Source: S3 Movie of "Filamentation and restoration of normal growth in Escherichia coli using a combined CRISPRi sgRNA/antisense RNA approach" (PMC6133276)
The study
The authors use plasmid-borne inducible CRISPR interference in E. coli BL21(DE3) pLysS to lower FtsZ, a protein needed to build the division septum. IPTG induces the guide RNAs and aTc induces dCas9. A second plasmid carries antisense RNAs against the guides, induced by AHL. They test ways of reversing the knockdown.

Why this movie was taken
It films the "active" strategy in a microfluidic trap (1 µm high) fed with fresh medium at 37°C. Cells get 215 µM IPTG and 46 nM aTc for 2 h; then both are removed and 50 nM AHL is added. Images overlay bright field/phase contrast with mVenus (induced by aTc together with dCas9; presumably green) and mRFP (constitutive, on the antisense plasmid; presumably red). A printed label gives the current inducers. The clock is hh:mm; the movie starts 1 h into induction and runs from 01:00 to 08:30 in 39 frames, on average about 12 min apart. Scale bar 20 µm.

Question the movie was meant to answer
How do the length, division and fluorescence of individual cells behave before and after the inducer change?

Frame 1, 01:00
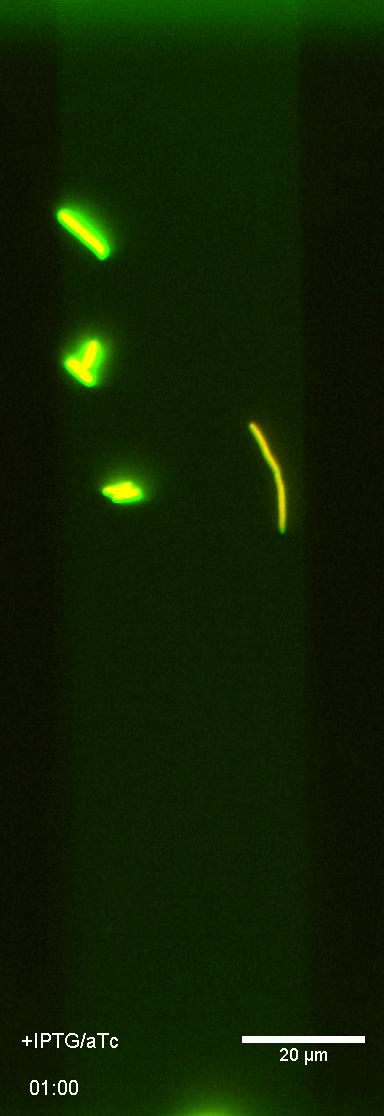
Each *E. coli* cell here carries a switch on its own division machinery. Normally FtsZ polymerises into a ring at mid-cell and recruits the enzymes that build the septum, so a rod divides about once per mass doubling. Here aTc induces dCas9 and IPTG its guide RNAs; together they block *ftsZ* transcription. Existing FtsZ is then mainly diluted by growth, so division should fail with a delay while the side walls keep elongating. The experiment will ask whether removing both inducers and adding AHL, which makes antisense RNAs to sequester the guides, lets filaments divide again. The 1 µm-high trap keeps cells in one layer.

One hour into induction, the few founder cells are in mixed states. One is already a filament about 19 µm long, consistent with blocked septation, though it may have been long before filming. Its mRFP dips by about a fifth at a slight bend halfway along, so a septum has probably started there without parting the halves. Another rod is about 10 µm, and two small groups contain shorter cells. All carry mRFP, so the antisense plasmid is probably present throughout. The mVenus signal shows that aTc induction has occurred, but the filament is dimmer than the short cells. Reporter brightness therefore does not predict length here; inherited FtsZ, guide level, growth rate or plasmid copy number could explain the difference.

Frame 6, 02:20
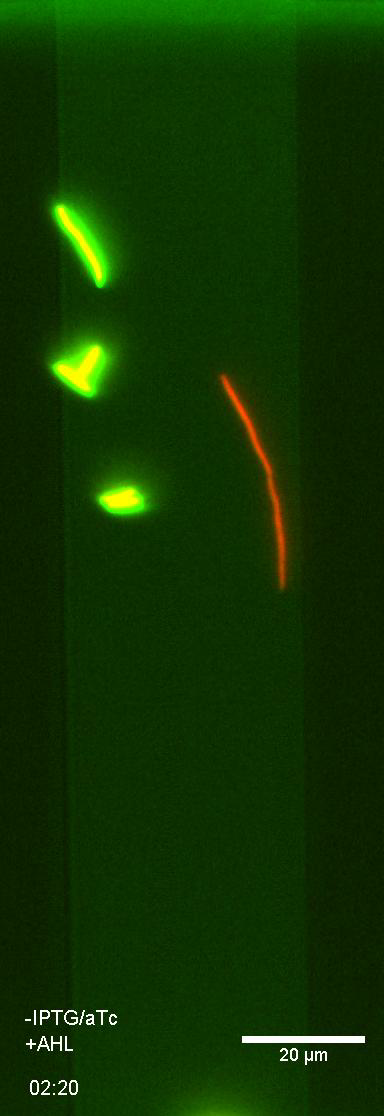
The cells keep adding side wall without separating, and the block outlasts the change of inducers. The filament roughly doubles, from about 19 to 37 µm in 80 min, with both ends advancing; the bright rod goes from about 10 to 15 µm, and the small groups enlarge only modestly. Faster growth thus becomes a stronger candidate for the filament's low mVenus, because a stable protein is diluted by growth.

AHL replaced IPTG and aTc by 02:00, only about 20 min ago. Recovery should lag: antisense RNA can sequester guides, but dCas9 complexes already on *ftsZ* probably persist for a time, and FtsZ must then reach ring-forming levels. The mRFP dip halfway along the filament keeps its place through the doubling and deepens to about 30%. A constriction that began under induction and stalled fits this better than a bend; in other FtsZ-depleted *E. coli*, potential division sites survive the block (PMC5061873).

The filament's mVenus falls about threefold between 01:30 and 02:00, while its mRFP does not. It lengthened only about 15% then, so dilution cannot explain the drop. The mVenus glow around the bright cells does not fall in the same step, which argues against bleaching or display scaling common to all cells; the cause stays open.

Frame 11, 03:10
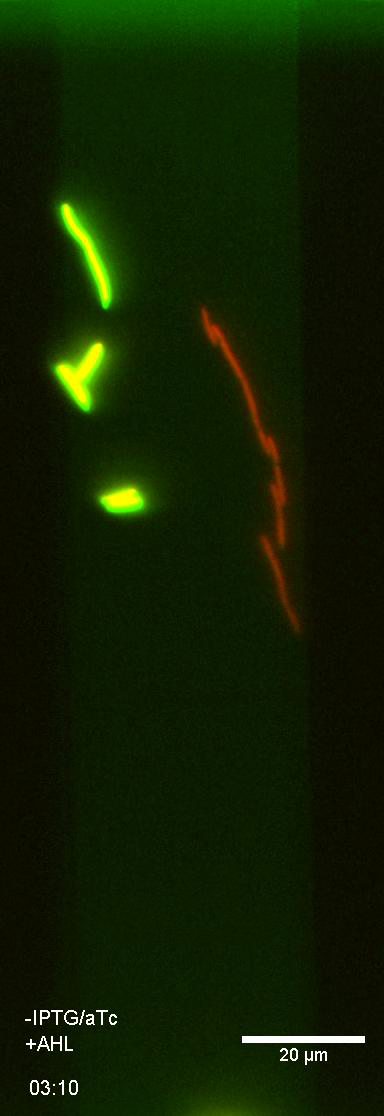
Separation comes first in the low-mVenus filament, which breaks into about six pieces. Before it parts, mRFP dips appear about three-quarters of the way along by 02:30 and on both sides of the old midpoint dip by 02:40. By 02:50 the chain steps sideways about 4 µm from the midpoint, while the midpoint dip itself has deepened into a gap, so the stalled site and new ones are maturing together. The upper end steps aside by 03:00, and by 03:10 daughter ends slide past one another, showing that cells have separated rather than merely bent. Their combined length reaches about 60 µm, from 37 µm, so growth continued while septation resumed.

FtsZ probably regained ring-forming levels. In other FtsZ-depleted *E. coli* filaments, the potential septation sites are not lost and become active once enough FtsZ returns (PMC5061873), which would explain nearly simultaneous cuts along one cell.

The bright rod grows only from about 15 to 19 µm without separating, the middle group's longer cell from about 7 to 8 µm, and the lowest group hardly changes. Faster recovery with low mVenus fits a smaller dCas9 load, diluted sooner by growth, but weak initial knockdown could also explain it; without a no-AHL comparison, the antisense contribution remains unproven.

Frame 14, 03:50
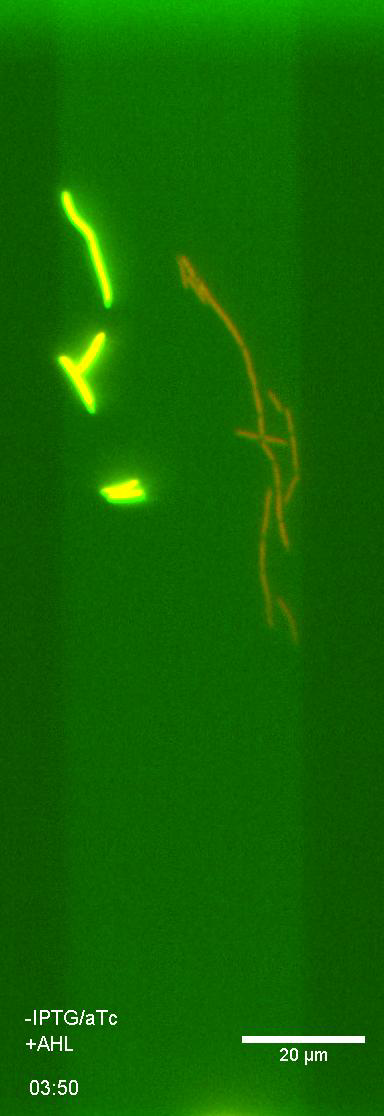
The low-mVenus lineage has passed from a first burst of cuts into sustained growth and division, so septum building is working again but unevenly. Its six or so pieces become roughly nine or ten (overlaps make the count approximate), while combined length rises from about 60 to about 100 µm. New breaks free cells of only 3-8 µm near the upper end and in the middle, yet the long upper segment, now above 25 µm, shows only a shallow mRFP dip at a bend about 20 µm along and has not parted. FtsZ, segregated nucleoids or both may limit which sites mature first.

The bright cells elongate slowly: the bent rod grows from about 19 to 21 µm without separating and the middle group's longer cell from about 8 to 10 µm, while the lowest group keeps its size. They are bright in mRFP as well as mVenus, so slow growth, and hence poor dilution of stable proteins, probably explains their signal as much as heavy dCas9 induction does. High dCas9 can itself be toxic to *E. coli* with some guides (PMC5954155), so cause and effect remain open. The dividing cells' shift toward mVenus parallels the rising background and is not evidence of re-induction.

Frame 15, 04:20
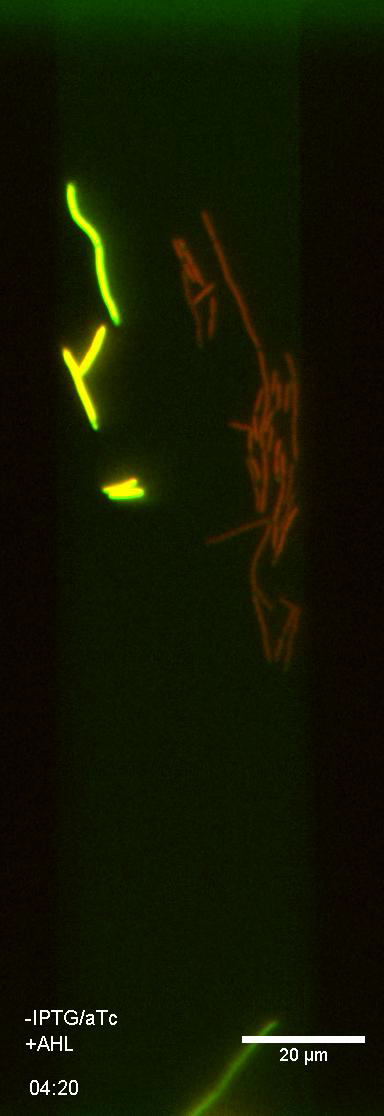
On average, the recovered low-mVenus lineage now divides about as fast as it grows. Its nine or ten cells have become at least twenty, though overlaps obscure the count, and combined length has roughly doubled in 30 min. Many daughters are only 4-10 µm, so FtsZ supply probably now supports repeated septation. Recovery is still uneven: one cell near the upper end is about 27 µm long, with only a shallow mRFP dip near its leading tip, and that tip has pushed upward past a cluster of short siblings.

Among the bright cells, elongation has picked up and septation is appearing unevenly. The bent rod lengthens from about 21 to 25 µm, and its mRFP now dips by about a third halfway along, so a septum is probably forming there although the halves stay in line. Earlier stages may have been hidden by glare from the overexposed cell. The middle group's longer cell grows from about 10 to 14 µm without a mid-cell gap, and the lowest group barely changes. Division still lags far behind that of the dim lineage, consistent with persistent *ftsZ* repression.

With the background down again, the dividing lineage is still low in mVenus. A filament with moderate mVenus, at least 20 µm long, also enters at the bottom; its history is unknown.

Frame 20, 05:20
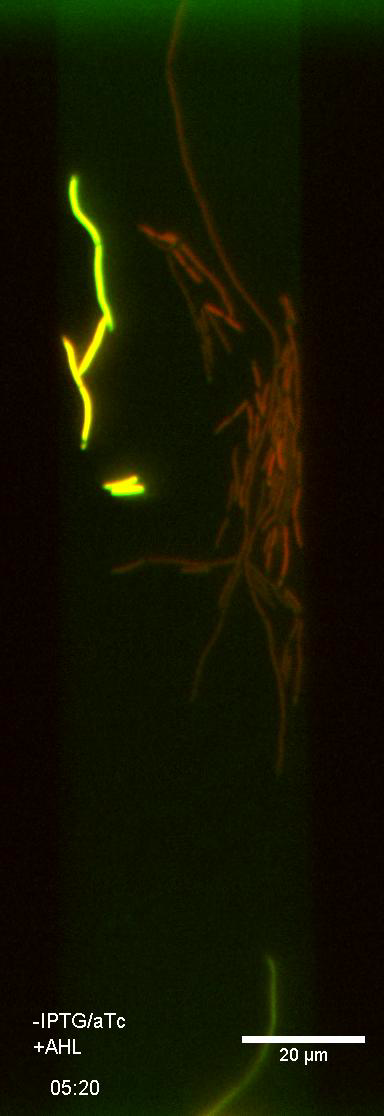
Growth and division have separated inside the recovered lineage too. The long upper cell goes from about 27 to at least 60 µm in an hour and leaves the field. A dip near its leading tip deepens, so one short end piece may be cut off, but tens of micrometres behind it show no gap. It advances faster as it lengthens, as expected if the whole side wall elongates, although neighbours may also push it. At the lower edge, other thin cells reach roughly 20-30 µm, while much of the crowd stays short and becomes denser.

Because this filament is as low in mVenus as its dividing siblings, reporter level does not predict recovery here. Probably FtsZ, residual repression complexes or plasmids were inherited unequally; DNA damage or poor nucleoid segregation could also block septation.

Two bright cells now show septation. The middle group's longer cell reaches about 18 µm, with a gap appearing near its middle and a small fragment set off at its lower pole. That off-centre cut could be minicell-like, with FtsZ returning to a pole, but nothing here reports DNA content. The bent rod grows little (about 25 to 27 µm) and keeps its mid-cell dip without its halves parting. The lowest pair is unchanged. The bottom filament extends further into view, still uncut.

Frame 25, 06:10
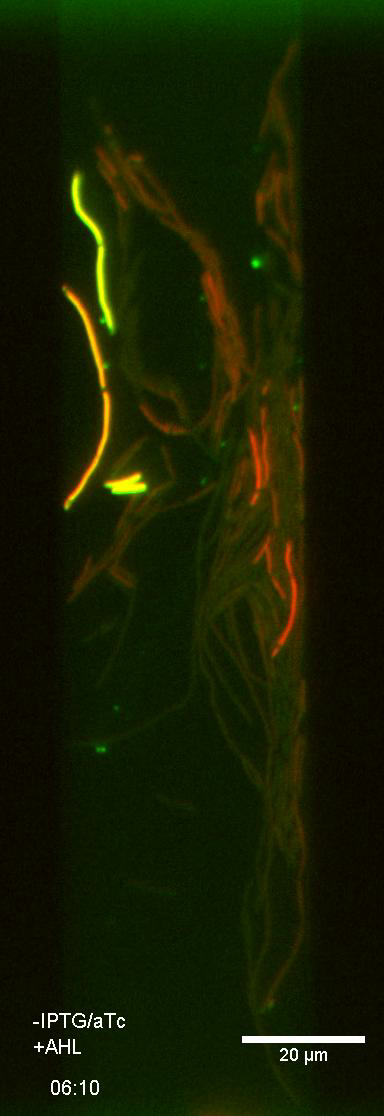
Recovery now reaches one strongly induced lineage. In the middle group, the longer cell's lineage doubles from about 19 to 38 µm, and its mid-cell gap becomes a clear break between two halves that each keep elongating. Its mVenus falls relative to mRFP as it grows, as expected if reporter, and probably dCas9, made before aTc removal is diluted while mRFP is still synthesised. The bent rod stays near 28 µm with its mid-cell gap still not parting, and it and the lowest group keep high mVenus, which fits poor dilution. A septum can therefore form in a cell that is hardly growing.

The middle group's short, thick partner disappears between 05:30 and 05:40, with small mVenus-positive spots nearby; lysis is plausible, but it may have washed away. FtsZ-deprived *E. coli* elsewhere lose membrane integrity (PMC5061873), so long arrest could itself be harmful. The long upper filament and the bottom filament also leave, probably by flow, so their fates remain unknown.

In the low-mVenus lineage, short cells coexist with lower filaments tens of micrometres long. Several mRFP-rich cells stand out, one about 20 µm long. This may reflect antisense-plasmid copy number or slower growth, but high mRFP does not ensure short cells.

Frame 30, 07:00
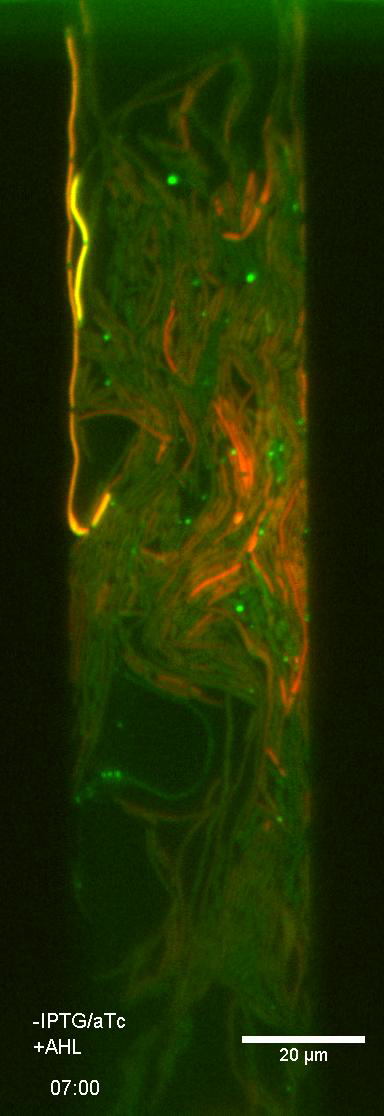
Growth and septation are now coupled again in more of the population. One mRFP-rich cell elongates from about 10 to 20 µm over 30 min and then splits near its middle by 06:50; by 07:00 its halves have drifted apart. A mid-cell cut at one length doubling suggests a working FtsZ ring.

The middle group's lineage grows fast, from about 38 to 85 µm in 50 min, and cuts at fairly regular spacing. By 07:00 three gaps leave four pieces of roughly 17-25 µm, still end to end against the trap wall. Septation is thus back in this strongly induced lineage but at several times normal cell length, as if FtsZ supports only some of the possible sites. Continued growth should dilute residual dCas9, although the mVenus dip at 06:50 reverses by 07:00 in all bright cells, so it is an imaging effect.

The bent rod stays at 25-28 µm and bright, its two halves still joined in line across a distinct mid-cell gap, so relief cannot come by dilution there. The lowest pair is reoriented and now resolves as one rod; loss or overlap could explain this. The low-mVenus lineage has nearly filled the trap, yet long filaments persist among its short cells.

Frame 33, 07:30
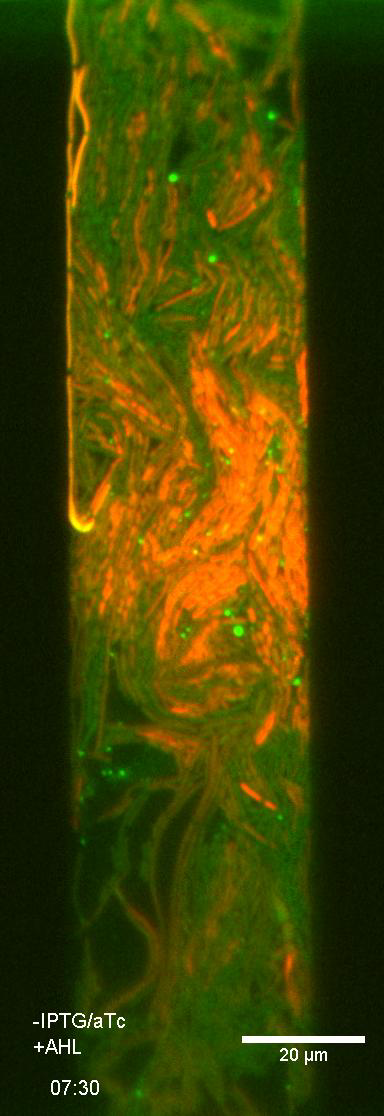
The trap's crowded interior is probably leaving fast exponential growth. Over 30 min, mRFP climbs in the short, tightly packed cells midway along the trap, spreading from a few bright cells to a broad core, while cells nearer the ends also rise but remain dimmer and patchier. Neighbours brighten to very different degrees, which argues against a simple display change. The core cells by now shift less than about half a micrometre in 10 min. Local nutrient limitation or compression may slow growth, so stable mRFP accumulates instead of being diluted; a plasmid copy-number rise or cell stacking could contribute. Because mRFP is constitutive, its rise does not report AHL action or recovered FtsZ.

The wall lineage slows but keeps dividing. Two traceable stretches lengthen by only about a quarter, from roughly 17 to 21 and 24 to 29 µm, and each gains a new gap near its middle by 07:30. Septation thus catches up as elongation declines. This growth carries the bent rod upward, fast at first and then barely. That rod stays near 24-26 µm, yet its mVenus falls steadily, so dilution cannot explain the loss; bleaching, leakage or scaling could, and it does not show that dCas9 has cleared.

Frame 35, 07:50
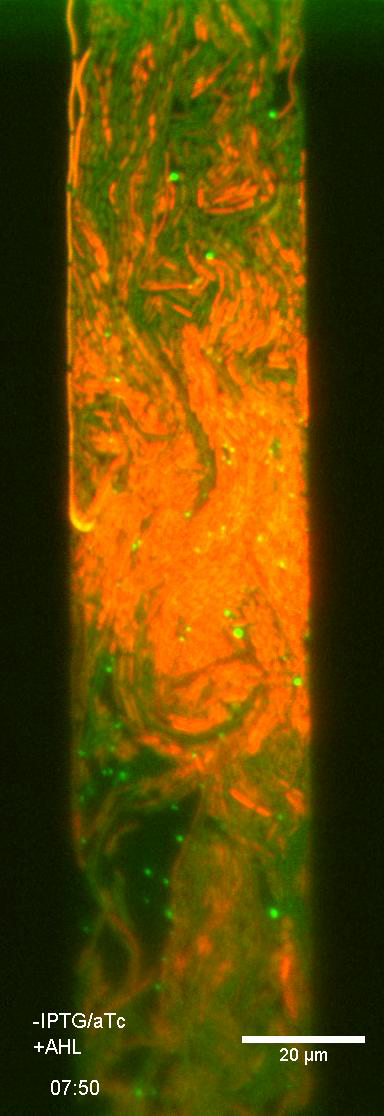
Growth is stalling across the crowded middle of the trap, and mRFP now builds up there nearly from wall to wall, reaching the display ceiling in many cells. The packed cells brighten almost in place: swirls and embedded mVenus-positive spots barely move, so invasion by already bright cells explains little of the spread. Constitutive synthesis probably continues while dilution has slowed, although increased plasmid copy number could add to it. Local crowding is not the whole cause, because long filaments curving around and between the short bright cells stay low in mRFP. They may still elongate, or carry fewer plasmids.

The wall lineage, already slowing, now nearly stops: its two traceable stretches stay near 21 and 29 µm, without clear new gaps. Their mVenus falls relative to mRFP anyway, so mRFP accumulation or bleaching fits better than dilution. This weakens the prospect of clearing residual dCas9 by growth. Toward the lower end, several pale filaments disappear as an open pocket widens; washout is plausible, lysis possible.

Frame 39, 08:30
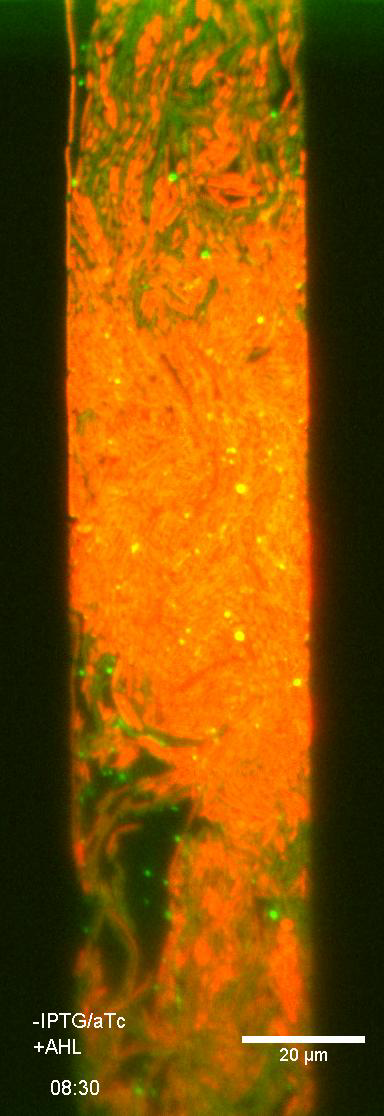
Growth has largely stopped across the packed interior. The bright core extends roughly 15-25 µm toward each end by isolated cells and patches brightening in place until they merge, while embedded spots and filament outlines hardly move. Inside the older core the display is at its ceiling, so continued accumulation is visible mainly at its margins and in late cells. Many pale filaments inside the core now brighten too, so their low mRFP at 07:50 was a delay rather than a lasting exception.

Cells beside the open pocket do not refill it in 40 min, so compression alone does not explain the arrest; nutrient depletion or a stress response is probable. Because mRFP needs oxygen to mature, its rise suggests that some oxygen remains.

The bent rod, the founder whose halves never parted, disappears from beside the upper wall lineage between 08:10 and 08:20. It leaves a gap with new mVenus-positive spots along its former track, which makes lysis more plausible than washout in a jam where nothing else moves. That founder therefore formed a septum but left no growing lineage.

Individual divisions can no longer be followed here. The movie supports uneven recovery of septation after the inducer change, but cannot isolate AHL's contribution.

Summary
FtsZ assembles the mid-cell ring that builds the septum. Guide RNA and dCas9 block its transcription, so growth dilutes existing FtsZ and rods become filaments. Antisense RNA should sequester the guides, but FtsZ must also be rebuilt, so recovery lags. From 01:00 to 02:20, the low-mVenus filament grew from about 19 to 37 µm without separating, spanning the inducer change (by 02:00), although a shallow constriction marked its middle from the start. It had broken into about six pieces by 03:10 and nine or ten by 03:50, then at least twenty by 04:20. Division stayed uneven: one descendant reached at least 60 µm by 05:20 with at most one cut near its tip. The high-mVenus founders lagged. One lineage showed a mid-cell gap by 05:20, had clearly divided by 06:10 and reached about 85 µm in four long pieces by 07:00. The bent rod gained a mid-cell gap by 04:20, stayed near 25-28 µm with its halves in line, and vanished by 08:20, probably by lysis. From about 07:20 growth slowed in the filled trap, and mRFP accumulated across the packed cells until 08:30.

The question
Partly answered. Before the change, the one cell already filamentous elongated without separating (01:00 to about 02:00). Afterwards it kept elongating, then divided repeatedly from about 02:50, giving short cells alongside long filaments (03:10-05:20). Strongly mVenus-positive founders recovered late or incompletely (04:20, 05:20, 06:10). In growing lineages mVenus generally fell relative to mRFP, consistent with dilution after aTc removal, but one early drop was too fast for dilution, and background changes and possible bleaching limit this reading. Late mRFP rose as growth slowed (07:30-08:30). The movie shows that septation can return, but there are few founders, no earlier baseline and no comparison without AHL within it. The paper's companion movie without AHL (S4), chosen for slow growth, also shows division returning, about 8 h after inducer removal, so AHL is not strictly required and the two delays cannot be compared fairly. Crowding hides most individual cells after about 07:00.

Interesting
1. The one low-mVenus founder grew and separated first. A smaller dCas9 load, diluted faster, could explain this, as could weak initial knockdown. Yet the slow, bright bent rod also formed a mid-cell gap by 04:20, so its deficit may lie partly in growth and separation rather than only in starting a septum. Confidence is moderate for the pattern, low for the cause, with so few founders. Test: track many cells with tagged dCas9 and FtsZ, with and without AHL.

2. Within the recovered lineage, a filament grew past 60 µm while equally dim siblings divided (03:50-05:20). Unequal inheritance of FtsZ, repression complexes or plasmids is possible, as are DNA damage and poor nucleoid segregation; FtsZ-deprived *E. coli* elsewhere accumulate unsegregated nucleoids (PMC5061873). The divergence is clear, the cause a guess. Test: image FtsZ rings, nucleoids and an SOS reporter together.

3. mRFP rose in place through the packed core, spreading toward the ends (07:30-08:30). Continued synthesis without dilution, probably from nutrient limitation or stress, would explain this; plasmid copy number could contribute. A similar rise appears in the companion movie without AHL once its trap fills, so AHL is not needed for it. Confidence is moderate. Test: vary flow and trap length, and compare a chromosomal reporter with plasmid counts.

